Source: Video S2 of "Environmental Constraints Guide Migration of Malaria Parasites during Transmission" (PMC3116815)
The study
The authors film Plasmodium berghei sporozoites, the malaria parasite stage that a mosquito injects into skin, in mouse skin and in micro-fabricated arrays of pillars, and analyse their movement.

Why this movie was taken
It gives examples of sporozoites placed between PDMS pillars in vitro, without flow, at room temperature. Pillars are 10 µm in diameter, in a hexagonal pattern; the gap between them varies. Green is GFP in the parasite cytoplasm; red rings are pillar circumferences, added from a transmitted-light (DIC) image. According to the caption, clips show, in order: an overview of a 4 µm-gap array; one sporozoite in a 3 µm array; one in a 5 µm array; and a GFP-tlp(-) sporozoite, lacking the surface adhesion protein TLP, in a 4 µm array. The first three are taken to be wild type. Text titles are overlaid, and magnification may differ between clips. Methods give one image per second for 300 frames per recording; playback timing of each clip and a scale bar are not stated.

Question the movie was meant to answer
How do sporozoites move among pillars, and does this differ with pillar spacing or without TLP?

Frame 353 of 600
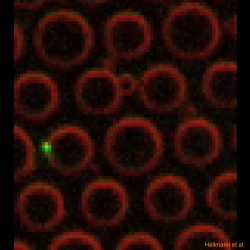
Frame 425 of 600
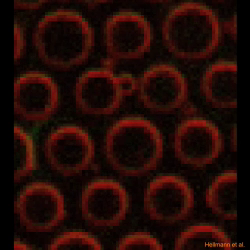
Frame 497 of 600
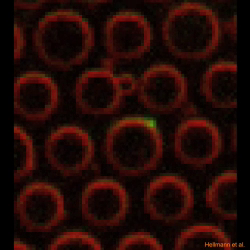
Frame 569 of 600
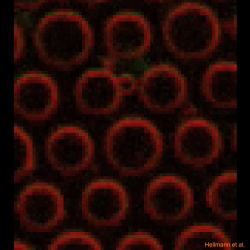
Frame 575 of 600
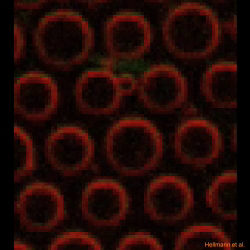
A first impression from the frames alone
The tlp(-) cell makes a second, wider loop around the same pillar, riding on the surrounding pillars. At 372-388 the body hugs the central pillar. From 405 it stands off the wall, lies against the left neighbour (425), bridges to the lower left (437), hangs as a U-shaped arc between the two pillars below (453), and returns to the first pillar's right wall (469). The centre of this loop is still the first pillar. Using the 14 µm spacing as a ruler, I estimate a midbody distance rising from near the wall to about 7-10 µm before it falls again. The concave side faces inward but is away from the inner wall, and the convex side or ends appear to touch the outer walls. Inference: a ring of pillars can act as an outer rail, so sustained turning does not require the concave side to grip the pillar, and intrinsic body curvature may be flatter than the wall. TLP loss could favour this switch by weakening inner contact, but one cell cannot show that.

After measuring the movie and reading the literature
A malaria parasite's wider swing around a pillar
One malaria parasite lacking an adhesion protein spirals away from a pillar while its hollow side still faces that pillar, and one normal parasite circles a pillar just as loosely, so the movie does not link wide circling to the missing protein; only the mutant was seen to change from tight to wide.

What cannot be tested comes first. The movie is a flat projection with one tlp(-) cell, so it cannot show floor contact, adhesion to an outer wall, or how often wide swings occur in either genotype.

Sporozoites are crescent-shaped gliders that circle on glass. Among pillars, the natural picture is a crescent wrapped around a pillar, hollow side inward. The first reader saw a tlp(-) cell leave this position and swing more widely, apparently riding on neighbouring pillars.

The wide swing is real in this one cell. Its midbody lies 4.5 µm from the pillar centre at frame 374, 8.7 µm at 422, and about 10 µm at 452, stable over analysis settings. The hollow side faces the pillar throughout 364-460. The body flattens, though not steadily: it tightens again at 452-454. Two details need correcting. The path is one outward spiral of about 1.5 turns. And at 469 the cell has not resumed its orbit: its curvature has reversed, its convex side lies against the first pillar, and it passes the next pillar in the opposite sense.

The same movie offers one wild-type comparison. In the 4 µm array a cell circles at a midbody radius of 7.5 µm (6.0-8.9), with an outer pillar nearest in 27-29 of 45 images, always on the convex side, even after correcting a 0.55 µm offset. Loose circling is thus seen in 2 of 2 measured cells and does not need TLP loss. But this control has limits. The wild-type cell runs mid-gap, within 1 µm of an outer wall in only 1-3 of 45 images if pillars are 5 µm in radius, and never starts from a tight orbit. It therefore neither confirms a rail nor tests the tight-to-wide switch, seen in 1 of 2 cells.

The simplest reading is that a curved, flexible body keeps turning without holding the inner pillar with its middle, while neighbours limit or deflect it. The tlp(-) cell also turned while standing 1.1-1.7 µm off one outer pillar. Against a fixed natural radius, the paper states circling diameters of 8-12 µm, smaller than both cells here. Brightness changes suggest changes in height or tilt, so floor gliding remains open.

The paper reports obstacle deflection and shows circular tracks wider than a pillar in the 5 µm array, but no figure on pillar arrays plots which side faces which pillar. Hopp et al. describe a related contrast in skin: tighter tracks on vessels, looser tracks away from them. What is left is a detailed description of one excursion: a modest new case of a known kind.

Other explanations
1. Outer pillars act as a rail that sustains the turn. For: projected gaps of 0.0-0.3 µm at two pillars in the tlp(-) cell. Against: 1.1-1.7 µm off the lower-left pillar while still turning; outer gap under 1 µm in only 7 of 35 tlp(-) images and 1-3 of 45 wild-type images; turning occurs on glass. About 15%.
2. Floor gliding or a change of height or tilt, pillars incidental. For: peak brightness falls from 130-190 (346-362) to 28-40, consistent with tilt or height change. Not testable in 2D; it could be the main cause (about 15%) or accompany the best explanation.
3. TLP loss causes the switch. For: tlp(-) adhesion defect; only the tlp(-) cell switched. Against: wide orbits also in the wild-type cell; tlp(-) pattern shares follow spacing as in wild type (Fig 7A). Not excluded: one cell per genotype. About 5-10% as the cause, overlapping with the others.
4. Noise, registration or repeated frames: signal well above empty areas, radius stable, repeats removed, recentring tested. About 3%.

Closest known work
Nearest opened: PMC3116815 (source, opened): same arrays, circling, deflection and wide circular tracks. Left as new: signed curvature and facing side through one tight-to-wide excursion, and the reversal at its end, in one cell.
PMC4594146 (Hopp 2015, passages opened): track curvature 0.077-0.125/µm away from vessels and 0.125-0.2/µm on vessels; cites Battista et al. 2014 simulations with curvature adapting to surroundings. Same kind of contrast, but track not body curvature, and skin not pillars.
PMC12606807 (review, passages opened): larger gaps promote circling.
PMC12884444 (passages opened): wild-type and tlp(-) traction on gels; no pillar data seen.
PMC8033522 (passages opened): cites topographical guidance; no pillar data seen.
PMC8557484: search listing only. Battista 2014 and the microstructured-surrogate work were not found in searches: untested leads, either of which could contain this.

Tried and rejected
TLP link: not supported, though not excluded. Outer-wall contact in wild type: my earlier count of 12/45 under 1 µm did not survive refined pillar fits (4-9/45; 1-3/45 with 5 µm radius), so it is withdrawn as evidence for a rail. Offset between green and pillars in the wild-type clip (0.55 µm) tested and does not change which pillar is nearest. Automatic Hough circles gave false pillars in the gaps of the tlp(-) clip; only well-fitting ones kept, and the cropped left pillar is less certain, so its 0.0-0.1 µm gap is too. Repeated frames: distinct images only, no speeds claimed. Wild-type turn count and direction not used because large steps may alias. The 3 and 5 µm clips are weak evidence and lean toward concave-side contact.

